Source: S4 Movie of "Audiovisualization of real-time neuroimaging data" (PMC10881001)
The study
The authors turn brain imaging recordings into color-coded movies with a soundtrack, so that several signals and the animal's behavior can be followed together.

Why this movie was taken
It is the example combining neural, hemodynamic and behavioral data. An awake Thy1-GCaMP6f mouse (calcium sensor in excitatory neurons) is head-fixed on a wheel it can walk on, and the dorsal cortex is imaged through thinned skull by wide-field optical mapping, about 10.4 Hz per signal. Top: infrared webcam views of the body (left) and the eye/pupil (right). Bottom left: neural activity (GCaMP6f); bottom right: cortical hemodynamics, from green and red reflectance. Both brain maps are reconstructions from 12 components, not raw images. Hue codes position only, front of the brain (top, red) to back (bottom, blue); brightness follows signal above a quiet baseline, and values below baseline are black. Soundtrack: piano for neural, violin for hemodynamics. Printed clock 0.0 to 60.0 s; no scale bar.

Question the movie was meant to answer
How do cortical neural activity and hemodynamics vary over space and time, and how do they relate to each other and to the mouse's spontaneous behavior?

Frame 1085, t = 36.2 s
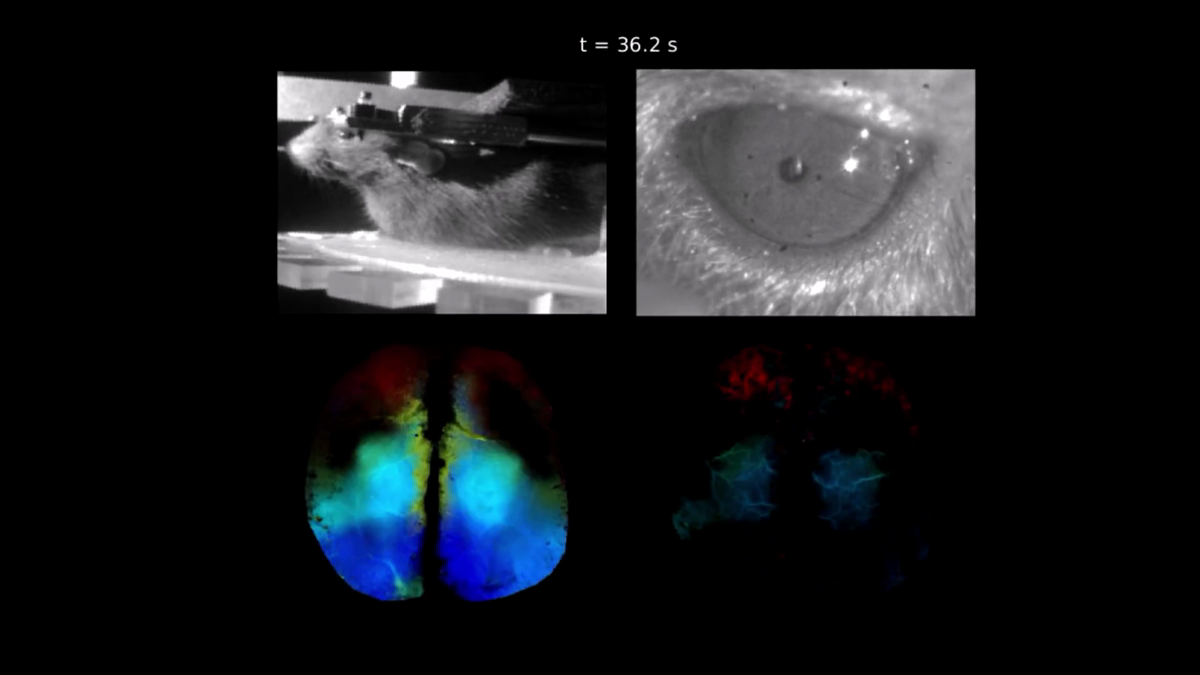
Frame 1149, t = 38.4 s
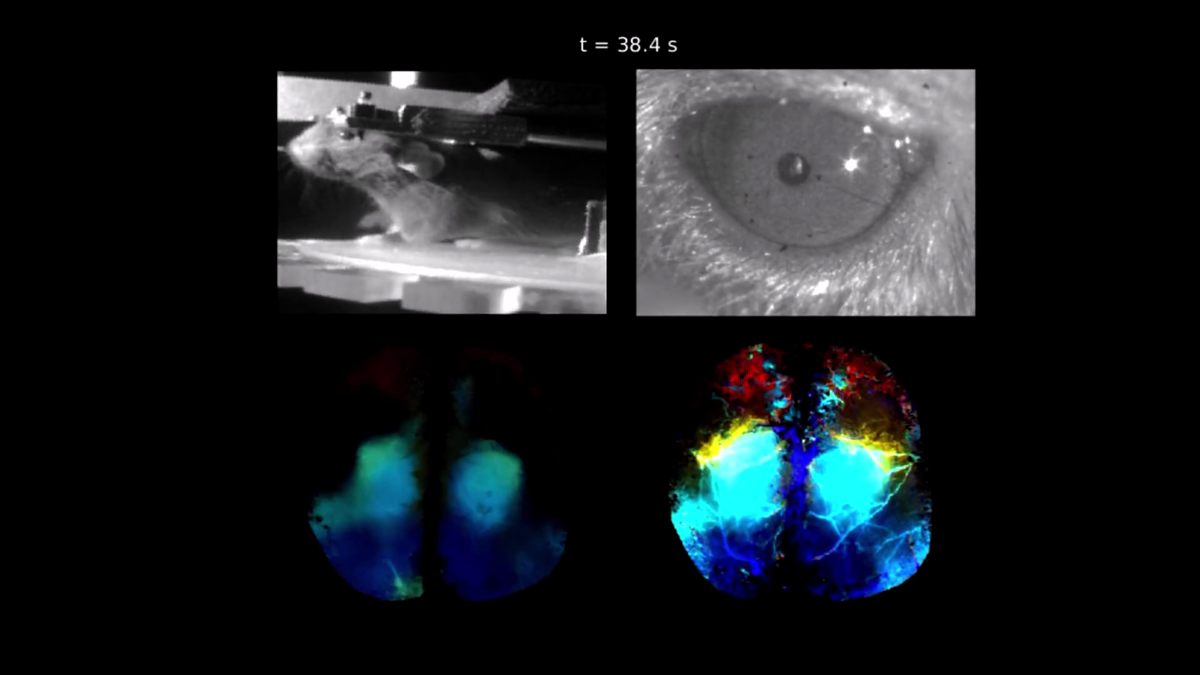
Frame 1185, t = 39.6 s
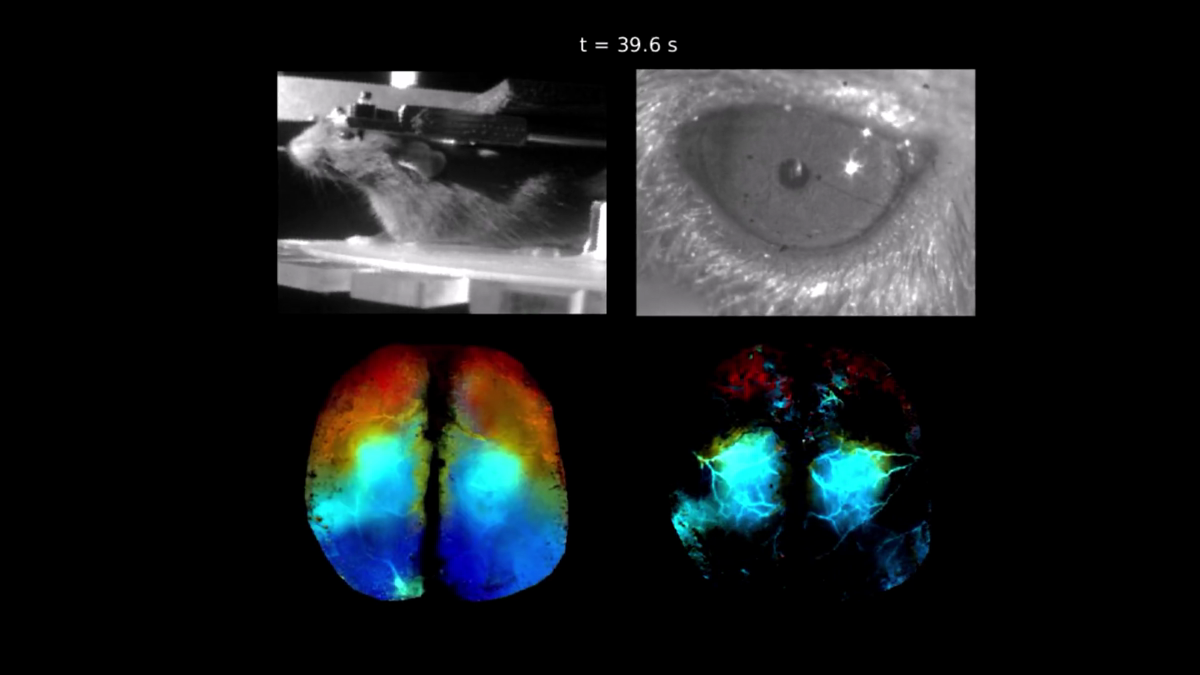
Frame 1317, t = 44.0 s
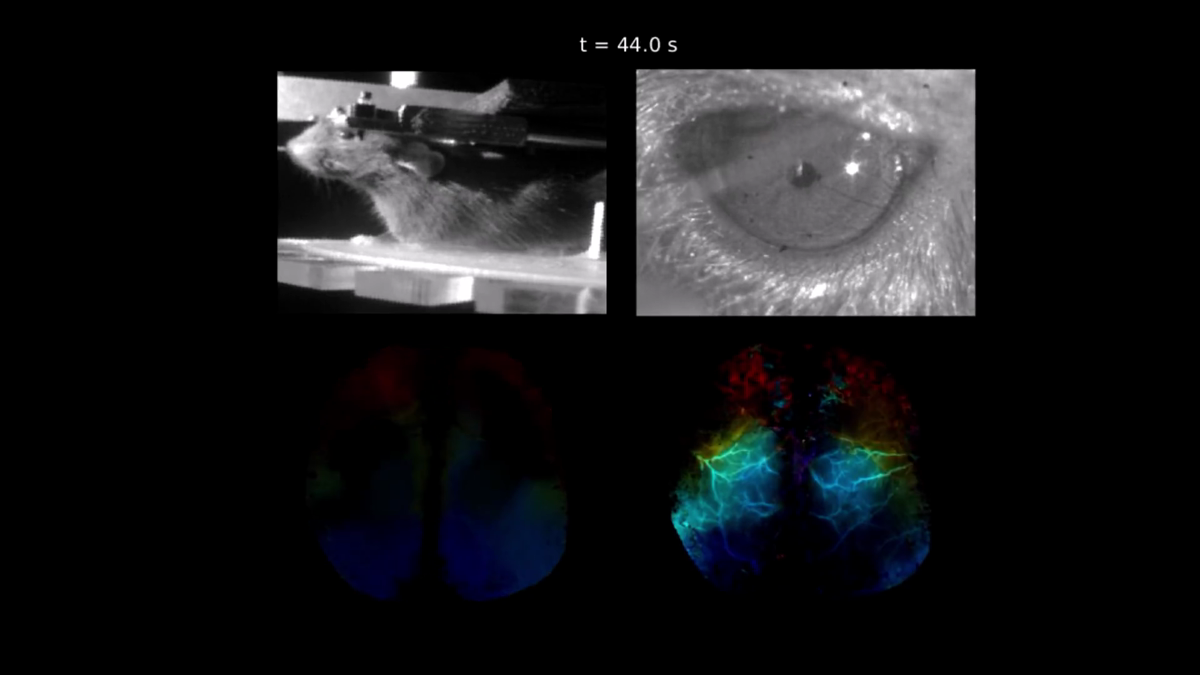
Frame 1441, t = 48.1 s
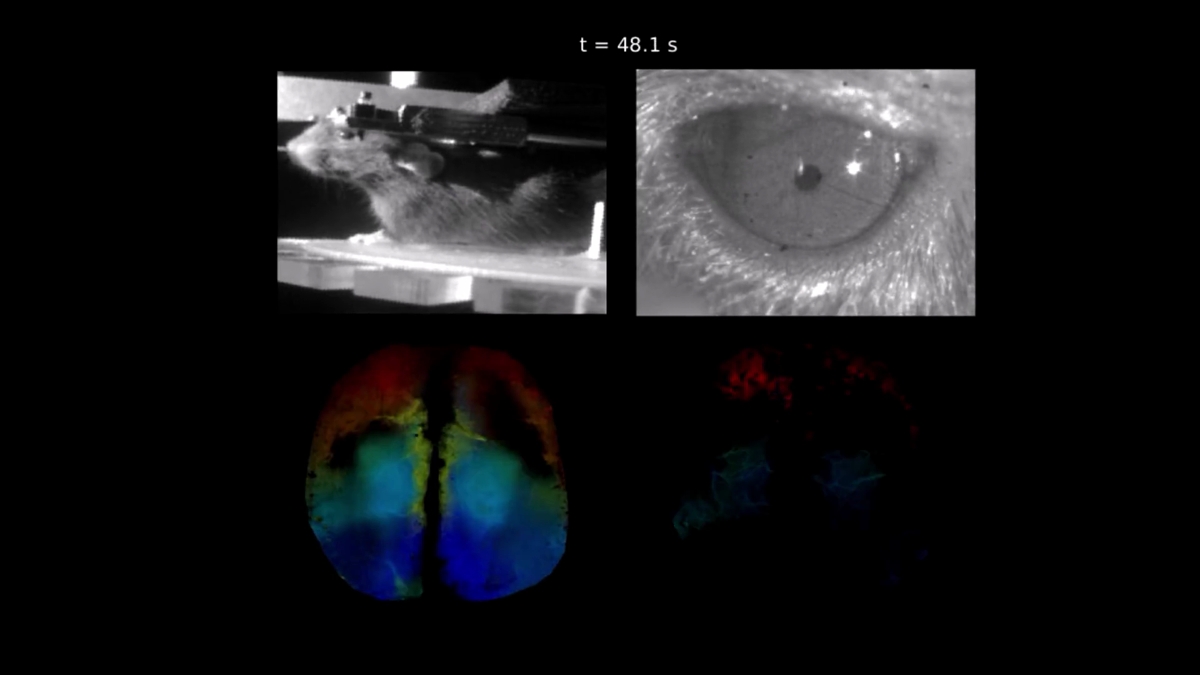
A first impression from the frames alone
Vessel signal collapses within 0.1-0.2 s, before the body visibly moves, as calcium surges. Seen: the vessel map goes from well filled to nearly empty between 36.0 and 36.2 s and between 48.0 and 48.2 s, and shrinks to a central core at 54.1-54.2 s, while calcium rises and trunk and wheel look still. Established: arterioles cannot constrict this fast. Inference: a mechanical event such as trunk or abdominal bracing could raise intracranial pressure and squeeze out superficial blood, so the collapse may be an optical sign of bracing before movement. Brain motion and hemoglobin crosstalk remain live alternatives, and the calcium surge itself may be partly inflated.

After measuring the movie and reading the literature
Cortex blood signal often drops as calcium surges
In one mouse over one minute, the cortex-wide blood signal fell by at least 40% in 9 of 21 calcium surges, and three times 0.2 to 0.5 seconds before walking or a large body movement, but 7 of 23 fast falls came with a still trunk and one run began without a fall, so the cause is unknown.

The cause cannot be settled from this movie: pressure, EMG, breathing, raw reflectance and image displacement are all missing, and the maps are rebuilt from 12 fixed components.

What is seen is a fast signal. When a mouse starts to run, blood in active cortex normally rises after the neurons fire. Here the opposite can come first. At 36 and 48 s the total-hemoglobin map falls below its display floor within about 0.3 s, and at 54 s it drops by about 40% in one 0.1 s step, while calcium surges. All 11 sampled regions fall at 36 s. The first reader's sighting is right for 3 of 3 named events.

The timing claim needs narrowing. The trunk is still until 36.4 and 54.3 s, but the eye jumps at 35.9 and 54.0 s, and before the 48 s event the trunk had twitched.

Counts show how general it is. Of 21 calcium surges above the display floor, 9 show a fall of at least 40%, 2 reach near zero and 3 barely change. The average fall exceeds time-shifted controls, also without the named events, and leads the calcium rise by 0.1-0.2 s.

Several measurements speak against bracing as the rule. Seven of 23 fast falls occur with a still trunk before and after, the clearest at 45 s. Of four trunk onsets from stillness, the 26.9 s run has no clear fall. At 7.3-7.7 s the signal rises during a calcium surge and twitch, and rises elsewhere are as abrupt as falls. Swings of both signs suit breathing or motion at least as well as a one-way squeeze.

Arterioles cannot act this fast (established). Displaced superficial blood has precedent: Eyre et al. found fast hemoglobin falls in large draining and meningeal veins at run onset and discuss intracranial pressure. Theirs followed onset and spared whisker-area vessels. What is left as new is small: simultaneous calcium, all sampled regions, and a lead over trunk movement, in one mouse. Breathing is a strong rival, since the same laboratory filters it from such data. Motion is untestable here. Depth is unknown because negative values are black.

The source text read does not mention the drop; Fig 4B plots dips in H2, H3 and H11 at what I infer is the 15 s event. The S1 movie has no hemodynamic panel and the other captions list none.

Verdict: a real fast signal, overstated as a pre-movement sign, probably movement-linked blood displacement, breathing or motion. Registered raw reflectance with a breathing trace would decide.

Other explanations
(1) Breathing-related blood volume swings, 25%. FOR: the same laboratory reports prominent 1-4 Hz breathing artefacts in reflectance but not fluorescence; fast falls at rest (7 of 23) and equally abrupt rises. AGAINST: falls are tied to calcium surges beyond shifts; main resting fluctuations here are 0.45-0.67 Hz. (2) Brain or head motion changing reflectance, 25%. FOR: right timing, global, can take either sign, which fits the 7.3-7.7 s rise. AGAINST: a fall at 45 s with no visible movement. Not testable: displacement is erased by the fixed-component reconstruction; no motion correction is described in the passages read. (3) GCaMP leakage into green reflectance or correction error, under 5% as sole cause. FOR: right sign. AGAINST: 3 of 21 surges change hemo by 10% or less, 11 of 23 falls lack a surge over 15 units, and hemo leads. The correction could still alter part of the calcium rise. (4) Active arteriolar constriction, under 3%: too fast. (5) Display clipping: rejected as sole cause because falls also occur above the floor (13.2 s, midline 188 to 26-23, right frontolateral 213 to 85), but it exaggerates the collapse.

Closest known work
PMC11931294 (Eyre et al. 2025, opened): nearest. Same: awake head-fixed mice, thinned skull, fast HbT fall around locomotion onset before the later rise, intracranial pressure discussed. Differs: theirs follows onset, is in draining and meningeal veins and absent in whisker-area artery and vein, with no neural recording. Left as new: simultaneous calcium, a fall in all sampled regions and a lead over trunk movement, in one mouse and three named events. PMC10592480 (Shahsavarani 2023, same lab, opened in passages): similar recordings, names breathing and heart contamination; no early drop in passages read. PMC6893036 (opened in passages): locomotion-triggered reflectance, regional; frontal reflectance rises; no pre-movement fall in passages read. PMC5003860 (opened in passages): WFOM correction methods. PMC4181491: abstract opening seen in search only; most dural vessels constrict in locomotion. Gao and Drew 2016 (PMC4764666): tried, not in the open collection; known only through Eyre. Garborg 2025: title in Eyre's reference list only.

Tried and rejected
Calcium crosstalk as sole cause (26.3 s surge without a fall; 45 s fall without a surge). Splice or frozen frames (panels advance smoothly). Clipping as sole cause. Eye movement as a general driver (correlation with hemo change at most 0.13 at all lags). Separating veins from motion by vessel shape or displacement: impossible in a 12-component reconstruction. Replication in S1/S2: no hemodynamic data. Breathing could not be measured: no breathing trace was extracted. A check failed on memory; a check was truncated and partly rerun as; a check (Gao and Drew) and a check (a further search) returned nothing.

